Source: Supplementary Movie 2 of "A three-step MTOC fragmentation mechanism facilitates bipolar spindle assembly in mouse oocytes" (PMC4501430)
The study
Mouse oocytes lack canonical, centriole-containing centrosomes; their spindle microtubules are nucleated by several acentriolar microtubule-organizing centres (MTOCs). The authors use quantitative live confocal microscopy to ask how a bipolar spindle is built from these MTOCs.

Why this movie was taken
It is part of the basic description of MTOC behaviour; no inhibitor is mentioned for it. One live oocyte, released from prophase arrest in culture, expresses EGFP-Cep192 (green, a pericentriolar material protein that marks MTOCs) and H2B-mRFP1 (magenta, chromosomes) from injected mRNA. Microtubules and the nuclear envelope are not labelled. Single panel; each frame is a z-projection of 25 confocal sections, 1.5 µm apart. The printed clock is h:min relative to nuclear envelope breakdown (NEBD, 00:00) and runs from -01:12 to 01:32, about 4 min per distinct frame; some frames are repeated. No scale bar is given. Text such as "Phase II" was added by the authors.

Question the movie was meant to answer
What happens, if anything, to the number, size, shape and position of the MTOCs around the chromosomes before and after NEBD?

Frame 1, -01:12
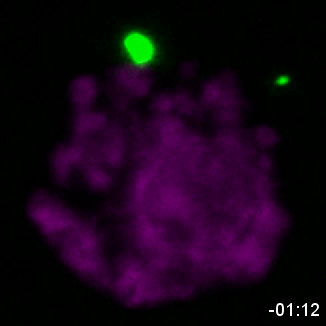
A mouse oocyte must build its first meiotic spindle without centrioles, so it relies on acentriolar MTOCs, assemblies of pericentriolar material whose scaffold protein Cep192 helps recruit microtubule-nucleating factors in other systems. In a somatic cell, two centrosomes largely predefine the two poles; here bipolarity has to emerge from however many MTOCs the oocyte has, and the film asks how their number, size and placement change as the nucleus opens and the chromosomes become accessible.

Seventy-two minutes before NEBD, the oocyte has left, or is just leaving, prophase arrest. Its Cep192 is concentrated in one large, compact MTOC beside the chromatin mass, with a much smaller one more than half the chromatin territory's width away, also just outside the chromatin. One to three large foci are typical of fully grown, arrested mouse oocytes (PMC6168266). Both probably lie on or near the cytoplasmic face of the unlabelled nuclear envelope, where MTOCs are known to gather. The big body is saturated, so a cluster of smaller units would look the same. The H2B-marked chromatin still spreads through a broad, roughly round territory as hazy clumps and thick strands, consistent with early condensation inside an intact nucleus rather than individualised bivalents. With so much material at one side, the oocyte has no visible two-pole arrangement; any such symmetry must be created later.

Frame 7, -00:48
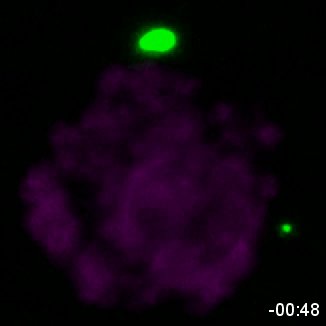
The oocyte repositions its MTOC material without yet breaking it up: Cep192 still sits in one dominant body and one small satellite. The small MTOC travels from the same side of the chromatin as the large one to its flank, following the chromatin border in uneven steps. That path fits transport along the cytoplasmic face of the nuclear envelope, probably by microtubule motors such as dynein. The large MTOC and a peripheral chromatin lobe shift slightly in the same rotational sense, so some nuclear turning may contribute, but the satellite moves much farther than either.

The large MTOC goes from oblong to nearly round to oblong again, and now lies lengthwise along the nuclear side. It may be a deformable assembly under changing forces, or an elongated one tumbling in projection; lasting stretch is not established. The chromatin remains hazy and clumped, and its fading H2B signal may be bleaching, so I would not read it as decondensation.

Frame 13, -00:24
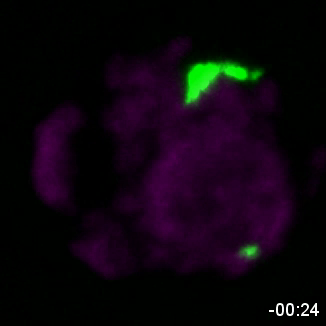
The oocyte now begins to remodel its MTOCs, 24 minutes before NEBD and so presumably with the envelope still in place. The large MTOC stays compact until about -00:32, then within two time points roughly doubles its length, first as a curved bar and then as a bent ribbon. Its thin neck and nearly separate end piece cannot be explained by tumbling of a rigid oblong, so this is real deformation, and perhaps the start of fragmentation.

The small MTOC keeps travelling round the chromatin border, away from the large one, and becomes broader and more elongated. It does not fade: its summed Cep192 signal is about 60% higher than at -00:48, mostly by -00:32, so it may recruit scaffold, although depth changes could contribute. Change in two separated bodies fits a shared cell-cycle signal, plausibly Plk1, whose active form is first detected at mouse MTOCs about 20 minutes before NEBD (PMC4319955). In the study's companion movie, MTOCs swell and loosen even without microtubules, but not when Plk1 is inhibited. The ribbon follows the chromatin margin, as expected if envelope-anchored dynein pulls softened material; neither motor nor envelope is visible. Both MTOCs partly overlie chromatin, probably from above or below the nucleus in projection. The chromatin regroups around a rounded region, possibly the nucleolus, but is not yet individualised.

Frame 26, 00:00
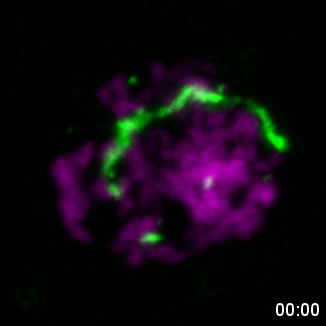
The oocyte stretches its softened MTOC material around the nucleus while its chromosomes condense. Until -00:04 the large MTOC draws out to both sides into a ribbon that thins as it reaches roughly two to three times its projected length at -00:24, so existing Cep192 scaffold is probably being redistributed. Dynein-dependent stretching around the envelope, reported in mouse oocytes (PMC6168266), fits this curved path. The stretch is uneven: from -00:16 one arm hangs on a thin bridge, which by -00:12 carries only about a tenth of the ribbon's brightest signal. The satellite becomes two linked beads, then several small foci appear, though I cannot trace each one's parent.

The chromatin condenses before the envelope gives way: by -00:04 its haze has drawn into thick strands and a sharp ring, probably around the nucleolus. At NEBD the territory shrinks by about 40% within one time point and the ring fills in, consistent with nucleolar disassembly and loss of envelope support. Total H2B signal rises only about 9%, so most of the brightening reflects tighter packing. The ribbon stays long but becomes kinked, as if it had lost a taut support, and its thin bridge is no weaker than at -00:12. MTOC material now borders much more chromatin, but still unevenly, without two poles.

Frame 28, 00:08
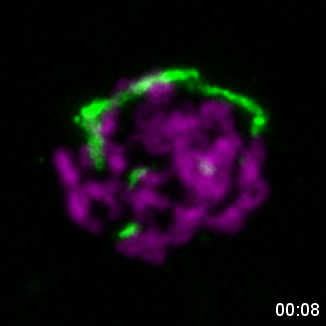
With the nucleus opening, the oocyte begins sorting its contents: chromosomes condense and gather inward while most MTOC material stays outside them. H2B-marked chromatin resolves from haze into separate thick rods and clumps. The chromatin lobes that lay beyond the ribbon are drawn in or overtaken, so by 00:08 Cep192 forms a cap along one chromatin border. Microtubules now able to enter the nuclear space probably help drive this, but they are unlabelled.

Fragmentation hardly advances. The beaded tip of one ribbon arm is probably the separate focus at 00:04, which by 00:08 lies deeper among the chromosomes in projection. The main ribbon persists, and its thin bridge recovers: it carries more than twice the Cep192 signal it had at NEBD, as if tension had eased or the arm had turned in projection. Bright material gathers at a sharp bend. Plus-end-directed kinesin-5 (KIF11), implicated in splitting mouse MTOCs, could supply outward force later.

The ribbon has regained a broad arch, so its kinking at NEBD is weak evidence for lost envelope support. A small focus opposite the ribbon shifts to the chromatin's outer edge, but no two poles exist yet.

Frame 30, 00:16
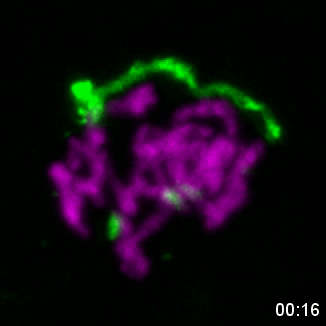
The oocyte now separates its MTOC material from the chromosomes more than it fragments it. The ribbon bows outward and the chromatin that overlapped it at 00:08 comes free, opening a clear gap beneath most of the arch. Growing microtubules probably fill this gap, with KIF11 sliding or chromosome-bound kinesins pushing the two apart, though none is labelled.

Within the ribbon, Cep192 is redistributed: the arm descending from the sharp bend shortens as a compact, saturated clump forms there by 00:12, then frays into small granules by 00:16. Retraction into the clump fits, but tilting in projection could exaggerate it. The thin bridge persists and brightens a little more, so the ribbon is still one connected body.

Two foci among the chromosomes end up close together, so MTOCs can also converge. The chromosomes resolve into sharper rods and loops, spread in uneven groups without a spindle axis.

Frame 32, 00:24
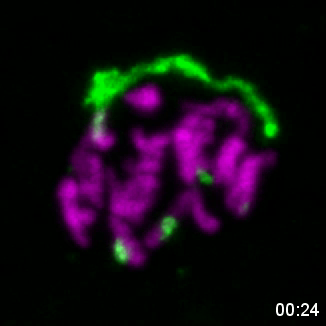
The oocyte now starts sorting its small MTOCs outward, while the large ribbon holds together. The two foci that had come close among the chromosomes part again: one moves steadily away from the ribbon toward the far chromatin edge, the other stays inside, so their convergence was temporary. Another focus also shifts farther from the ribbon. Outward sliding of antiparallel microtubules by KIF11 would fit, as would transport along chromosome arms, but neither is visible.

The tangled chromosomes resolve into thicker, separate rods with dark lanes between them, many running roughly from the ribbon side toward the far foci. This may be the first hint of microtubule-driven alignment, though one side still holds nearly all the Cep192 and no bipolar axis is established.

The ribbon's clump broadens into the adjoining arch and its loose granules are no longer separate, so the fraying at 00:16 did not lead to dispersal. The arm below the clump is visible again, reaching the end of a chromosome, so its earlier shortening was either brief or a tilt in projection. The opposite tip rounds into a bead without detaching, and the thin bridge survives.

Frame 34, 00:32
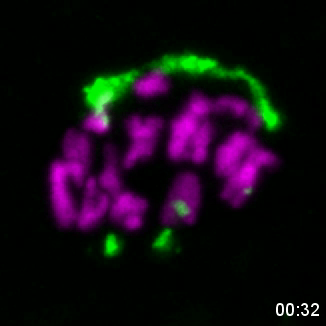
The oocyte begins to segregate small MTOCs from the chromosomes on the side opposite the ribbon, so Cep192 now sits outside the chromatin at both ends of a possible axis. Two foci that overlapped chromosome ends at 00:24 are clear of them by 00:32, mainly because the chromosomes draw back: one focus hardly moves and the other shifts a little outward. Chromosome-bound kinesins pushing along microtubules from these MTOCs would fit. The focus that had stayed inside now travels the same way, fastest by 00:28, but still overlaps a chromosome.

The chromosomes resolve into discrete bivalent-like bodies around a central clearing, in a mass that is shorter along the ribbon-to-foci direction. Mouse oocytes are known to form a chromosome belt around the early spindle, and this may be its start, though one chromosome moves up against the ribbon.

The ribbon holds nearly all the Cep192, thinning beside its clump but staying joined, so the two sides are far from equal poles.

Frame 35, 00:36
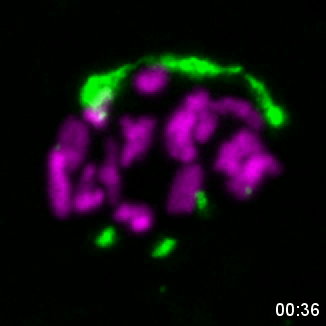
The oocyte now appears to be pulling its long MTOC ribbon apart. Cep192 gathers into three thicker bodies: the clump, a central bar and a bead-ended piece at the far tip. The link beside the clump, already weak at 00:32, becomes a faint thread. On the far arm, the stretch between two tapered ends loses more than half of its signal within one time point, at or near the thin bridge that had recovered since NEBD. These tapers, and the slight spreading of the clump and tip bead, suggest stretching under outward force, for which KIF11 sliding remains a good candidate. Dim Cep192 still spans both necks, so neither is severed.

The focus that overlapped a chromosome moves sideways to that chromosome's edge rather than straight outward, while the two already-cleared foci move slightly farther apart. The small MTOCs are therefore not yet converging on a pole. The central clearing widens as nearby chromosomes shift, consistent with growing unlabelled microtubules occupying it, but the chromosomes still form no tidy belt.

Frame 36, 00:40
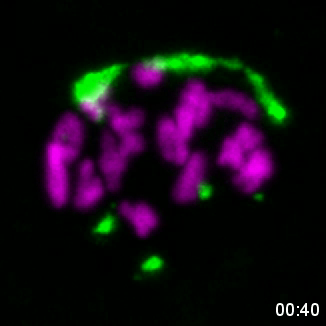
The oocyte is still drawing out its MTOC ribbon, and the link beside the clump is closest to failing. The thread that tied the clump to the central bar drops to less than half its signal at 00:36, barely more than blur between two facing ends might give, and the clump's tapered tip draws back. The clump and the bar themselves hardly move apart, so the thread thins without a large displacement. The far arm changes little: dim Cep192 still spans its weak stretch at about a fifth of the ribbon's brightest signal. The ribbon therefore gives way unevenly.

Among the small MTOCs, one moves clearly farther from the chromosomes, and a tiny one at another chromosome's edge comes free. The other cleared focus shifts back with its neighbouring chromosomes, so it gains no distance. Growing antiparallel microtubules slid by KIF11 could explain the outward moves. Chromosomes still flank the clearing without forming a belt, and most Cep192 stays on the ribbon side.

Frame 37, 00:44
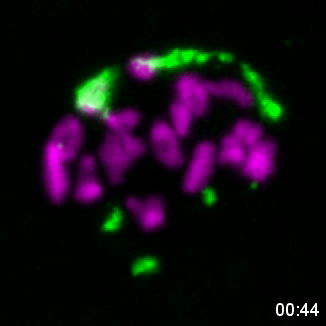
The oocyte now has its MTOC ribbon almost divided into three main parts, with smaller units forming within one of them. The far arm's weak stretch loses more than half its remaining signal, and the link beside the clump fades further as the clump's tapered tip shortens; only a trace of Cep192 is left at either place. The central bar thins into a row of beads, the last one held by a dim neck. Uneven tension along a softened scaffold would produce this, with KIF11-driven sliding a plausible source.

The focus lying against a rod-shaped bivalent comes clear of its end, mainly because the bivalent shifts toward the ribbon while the MTOC edges outward. Other small MTOCs gain no distance, and one moves slightly inward. Bivalents separate further around the clearing, but one stays attached to or overlaps the bar's end and another overlaps the clump, so sorting is incomplete and Cep192 remains lopsided.

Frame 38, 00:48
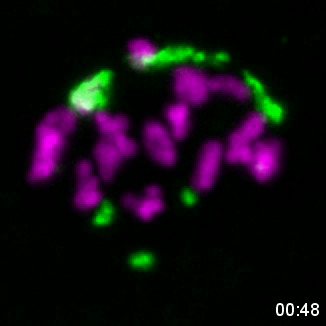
The oocyte now completes the break of its MTOC ribbon into three pieces and spreads its chromosomes sideways. Cep192 signal in both gaps falls to about the background for the first time, and the tip piece moves away from the central bar, which makes real breaks likely. The clump loses its small inner tail but keeps its distance from the bar. Fragmentation within the central bar does not advance: its end bead is still faintly joined to its neighbour.

The bivalents flanking the clearing move outward, most clearly beside the clump, while the bivalent nearest the far foci retreats toward the ribbon. The mass becomes about 8% broader, as expected if a growing, unlabelled microtubule mass pushes chromosomes toward a belt. It is not yet shallower overall, because the bivalent at the bar's end swings outside the arc while still overlapping the MTOC, perhaps tethered by microtubules.

Small MTOCs do not simply move outward. One leaves its bivalent's end and shifts sideways toward the other foci, possibly early dynein-driven clustering; another comes against a bivalent, and the outermost drifts slightly inward. Cep192 remains lopsided.

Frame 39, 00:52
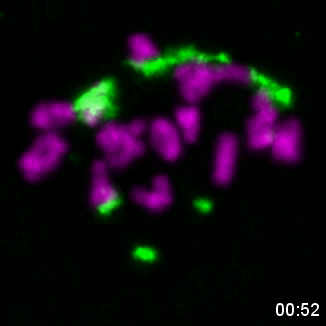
The oocyte turns its forming spindle slightly and keeps spreading its chromosomes sideways, while its MTOC pieces loosen rather than multiply. The line from clump to tip piece swings by about 6 degrees and the bivalents turn the same way by about 5, so chromosomes and MTOCs are moving together, probably through shared microtubules. The mass widens again: the two bivalents beside the ribbon's tip piece swing outward, and the long chromatin body beside the clump resolves into two bivalents, one abutting the clump. Growing microtubules pushing on chromosome arms would explain this, though neat belt order is still missing.

The clump becomes more ragged and granular, consistent with continued scaffold softening, and lies slightly closer to the chromosomes, partly because of the turn. The central bar spreads lengthwise and its beads appear rejoined, so that beading had not yet produced separate MTOCs. Both main gaps persist, further supporting a three-part break.

On the opposite side, one focus separates clearly from its rod-shaped bivalent as the two move apart, while another now overlaps the end of a neighbouring bivalent. The outermost focus gains no distance. Outward sorting thus remains local and reversible, with Cep192 still lopsided.

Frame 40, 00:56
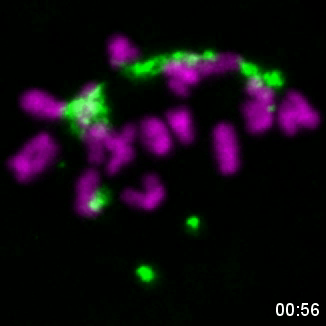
The oocyte now extends its forming spindle in both directions while it continues to turn in the same sense as at 00:52, by about 4 degrees for the bivalents and 7 for the line from clump to tip piece. On the side opposite the ribbon, the two free MTOCs move away from the chromosomes together, reversing the recent stall of the outermost one, while the central bar moves little. The separation between the two Cep192 groups grows by about 8%, as expected if KIF11 slides antiparallel microtubules apart. The third MTOC instead stays on its bivalent, broader and more diffuse, so sorting is still selective.

The tip piece rounds into two lobes with a dark notch, still joined by bright material on one side, and a small focus sharpens on the adjoining bivalent's edge. The clump opens into a lacy mesh, consistent with further scaffold loosening, and the bar shows beads again without clear breaks.

Bivalents at both flanks move outward, and the one at the bar's end largely pulls clear, weakening my tethering idea. The mass broadens, but bivalents still lie at different depths along the axis, so there is no ordered belt yet.

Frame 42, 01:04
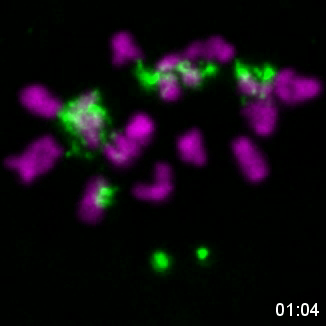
The oocyte now loosens and begins to fragment the MTOC material lying among its chromosomes. The central bar, still a continuous band at 01:00, resolves by 01:04 into a bright hooked piece, ring-like granules over a bivalent and an end bead, with dimmer links between them. The clump opens into a wider mesh that sheds granules toward neighbouring bivalents. Its area has grown by about a third since 00:52 while its summed Cep192 signal is unchanged, so the scaffold is swelling rather than being lost. In the study's companion movie, MTOCs swell into granular shells even without microtubules unless Plk1 is inhibited, so scaffold loosening may open the mesh and KIF11-driven sliding then pull it apart. The tip piece also turns granular.

The two free MTOCs stay compact, so fragmentation may need chromosome-dependent microtubule growth nearby, although size could also matter. They converge: the smaller moves outward, mostly by 01:00, then the larger shifts sideways toward it. This may be early dynein-driven pole focusing.

The larger MTOC also edges inward, as does the bar, so the two-way extension I described at 00:56 did not last. Bivalents spread around a wider clearing, some now outside the bar, leaving no ordered belt or matched poles.

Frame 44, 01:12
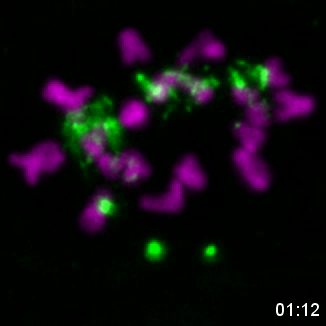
The oocyte keeps dispersing the Cep192 scaffold among its chromosomes, while the MTOCs at their edge stay intact. The clump's mesh opens by 01:08, then becomes a dimmer, broader haze of granules around a bivalent. The central bar draws into a thin arch with brighter ends and sheds specks into the clearing by 01:12. The tip piece breaks up further, with granules and one small focus along neighbouring bivalents. Microtubules growing around chromosomes and slid by KIF11 would explain this local spread.

The bivalent-associated MTOC rounds up by 01:08 and stays compact, so touching a chromosome is not enough to disperse an MTOC. The two free MTOCs move apart, mostly by 01:08, weakening my pole-focusing reading, and the larger drifts inward. With the bar also shifting inward, the two Cep192 groups are about 11% closer than at 01:04.

Bivalents vacate the middle: two shift away from the bar, and a rounded one moves up into the space between the clump and the bar. The resulting ragged ring may be an early chromosome belt seen obliquely, but matched poles are still absent.

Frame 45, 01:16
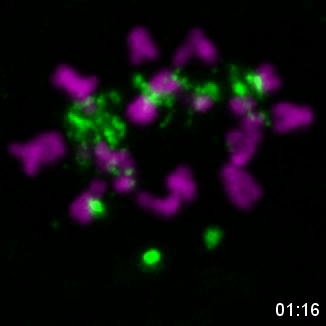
The oocyte now divides the Cep192 scaffold among its chromosomes into smaller units. The central bar's thin arch gives way to two main granular clusters with specks between them, so a stretched link probably failed, though dim strands may remain. The clump's haze resolves into short strands and granules as the bivalent embedded in it appears to slip out toward its neighbours, which now carry a few distinct foci. Some of this sharpness may come from focus. KIF11-driven sliding of microtubules growing around the chromosomes still fits.

The free MTOCs behave independently: the larger moves outward, while the smaller moves inward and looks broader and dimmer, so it may be loosening. Neither is consolidating a pole.

Many bivalents shift in the same rotational sense around the clearing, by about 6 degrees, opposite to the turn at 00:52 to 00:56. The forming spindle may therefore rock rather than rotate steadily, although the free MTOCs do not follow this time. The rounded bivalent continues away from the middle and abuts a bar fragment. The ragged ring persists, with Cep192 still lopsided.

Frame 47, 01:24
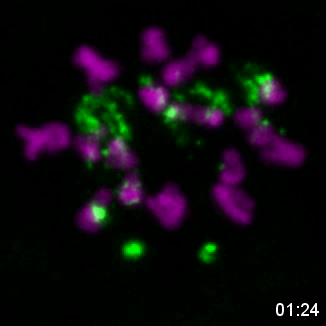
The oocyte keeps its Cep192 scattered as many small MTOCs while the forming spindle turns. Most bivalents again shift in the same rotational sense around the clearing, and both free MTOCs now go partly that way: the larger moves sideways, the smaller mainly outward. This supports a partial turn involving the free MTOCs too, contrary to 01:16, although the bivalent carrying its own MTOC does not follow.

Fragmentation changes form more than extent. The clump remains a mesh of curved strands, now mostly beside bivalents rather than over them. The bar's inner cluster disperses around its bivalents, leaving a compact focus at one bivalent's end, so scaffold can gather locally as well as spread. KIF11-driven sliding could redistribute it.

The smaller free MTOC is compact by 01:20, so its dim breadth was not lasting loosening, then appears two-lobed by 01:24, perhaps an early split. Both free MTOCs lie beyond the ragged ring, but most Cep192 remains opposite, without matched poles.

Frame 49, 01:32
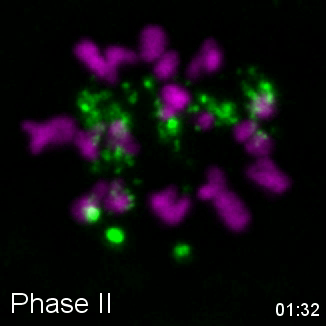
The oocyte is still breaking its Cep192 scaffold into smaller units, most clearly at the clump. Its curved strands become separate granules by 01:28, then spread among and past the two adjoining bivalents by 01:32. The outer bar fragment and tip piece also remain granular. Force on softened scaffold from growing, KIF11-slid microtubules still fits, and the change is gradual.

Most bivalents keep circling the clearing in the same sense, though more slowly, by about 4 degrees in 8 minutes. Both free MTOCs now clearly go that way, strengthening the case for a turning spindle, while the bivalent carrying its own MTOC moves little. The larger free MTOC also edges inward, and its distance to that MTOC falls by about a third; this could be early clustering, but rotation and projection alone might explain it. The smaller one is compact again at 01:28, so my suspected split at 01:24 did not take hold, and by 01:32 it is dimmer and broader, as it was at 01:16. These fluctuations come and go without much change in its total Cep192 and may be depth changes rather than loosening.

Ninety-two minutes after NEBD, one dominant MTOC has become many unequal ones among and around the chromosomes, yet this oocyte still lacks matched poles. That is not a failure: a bipolar first meiotic spindle takes 4–6 hours in mice (PMC7253481).

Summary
A mouse oocyte has no centriole-containing centrosomes, so it must redistribute acentriolar MTOC material before building two poles. At -01:12 this oocyte held nearly all its Cep192 in one large, compact MTOC beside the chromatin, plus a small satellite. From about -00:32 the large MTOC softened and stretched along the chromatin margin into a long ribbon. In other work, Plk1 loosens the scaffold and dynein stretches it around the envelope (PMC6168266 for the dynein dependence); neither is visible here.

At NEBD (00:00) the chromatin territory, already condensing, contracted by about 40% within 4 minutes, then resolved into bivalents. By 00:16 the ribbon had bowed away from the chromosomes, and by 00:32 small foci had cleared their far side. The ribbon's two thin links weakened from 00:32 to 00:36 and had faded to background by 00:48, leaving three main pieces. From 01:04 to 01:32 these became many granules among the bivalents, which formed a ragged ring. Scaffold loosening plus KIF11 sliding of unlabelled microtubules is the likely cause. At 01:32 the MTOCs remained unequal and lopsided, without two matched poles, as expected for a spindle that takes 4–6 hours to form (PMC7253481).

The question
The movie partly answers it. Number, size and shape clearly change: one dominant MTOC and a satellite (-01:12) become a stretched ribbon (-00:24 to 00:32), three main pieces (by 00:48) and many small, unequal MTOCs (01:04–01:32). Remodelling therefore starts before NEBD, while most fragmentation comes late: countable bodies stay at about four to eight from NEBD to 01:04, then rise to thirteen at 01:12 and about nineteen at 01:32. Position changes too: material extends around the chromatin, separates from it, then spreads among the chromosomes, with two free MTOCs opposite most of the Cep192.

Exact counts and volumes are uncertain because the signal saturates and projection merges or hides bodies. This oocyte is not the only pattern: in the study's first movie another untreated oocyte begins with five or six MTOCs and has about twenty or more by NEBD. One untreated oocyte cannot identify the forces, and filming stops before any final sorting into poles.

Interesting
1. The free MTOCs stay largely compact and the larger keeps its total Cep192 nearly constant from 00:56 to 01:32, while the clump swells and its site loses about 40% of its signal. Dispersal may need chromosome-dependent microtubules, although one bivalent-associated MTOC also becomes compact, so size or scaffold state may matter. The contrast is clear; its cause is uncertain. Label microtubules, then perturb Ran-GTP or KIF11 and compare MTOCs of matched size.

2. The far arm breaks at or near a weak point that existed before NEBD. Its bridge falls to about a tenth of the ribbon's brightest signal at -00:12, recovers to almost half by 00:32, then fades to background by 00:48. Cep192 scaffold may flow back when envelope tension is released, then fail under later spindle forces. Confidence is moderate, because tilt in projection could mimic recovery. Laser cutting, FRAP before and after NEBD, and higher-resolution imaging would test this.

3. The forming spindle may rock. Bivalents and the line of ribbon pieces turn together by about 10–15 degrees from 00:48 to 01:00, then the bivalents turn back by about 20 degrees from 01:08 to 01:32, joined clearly by both free MTOCs. Tilt or whole-oocyte rotation could mimic it. Confidence is low to moderate. Track bivalents, microtubules and the cortex in 3D, with and without actin inhibition.

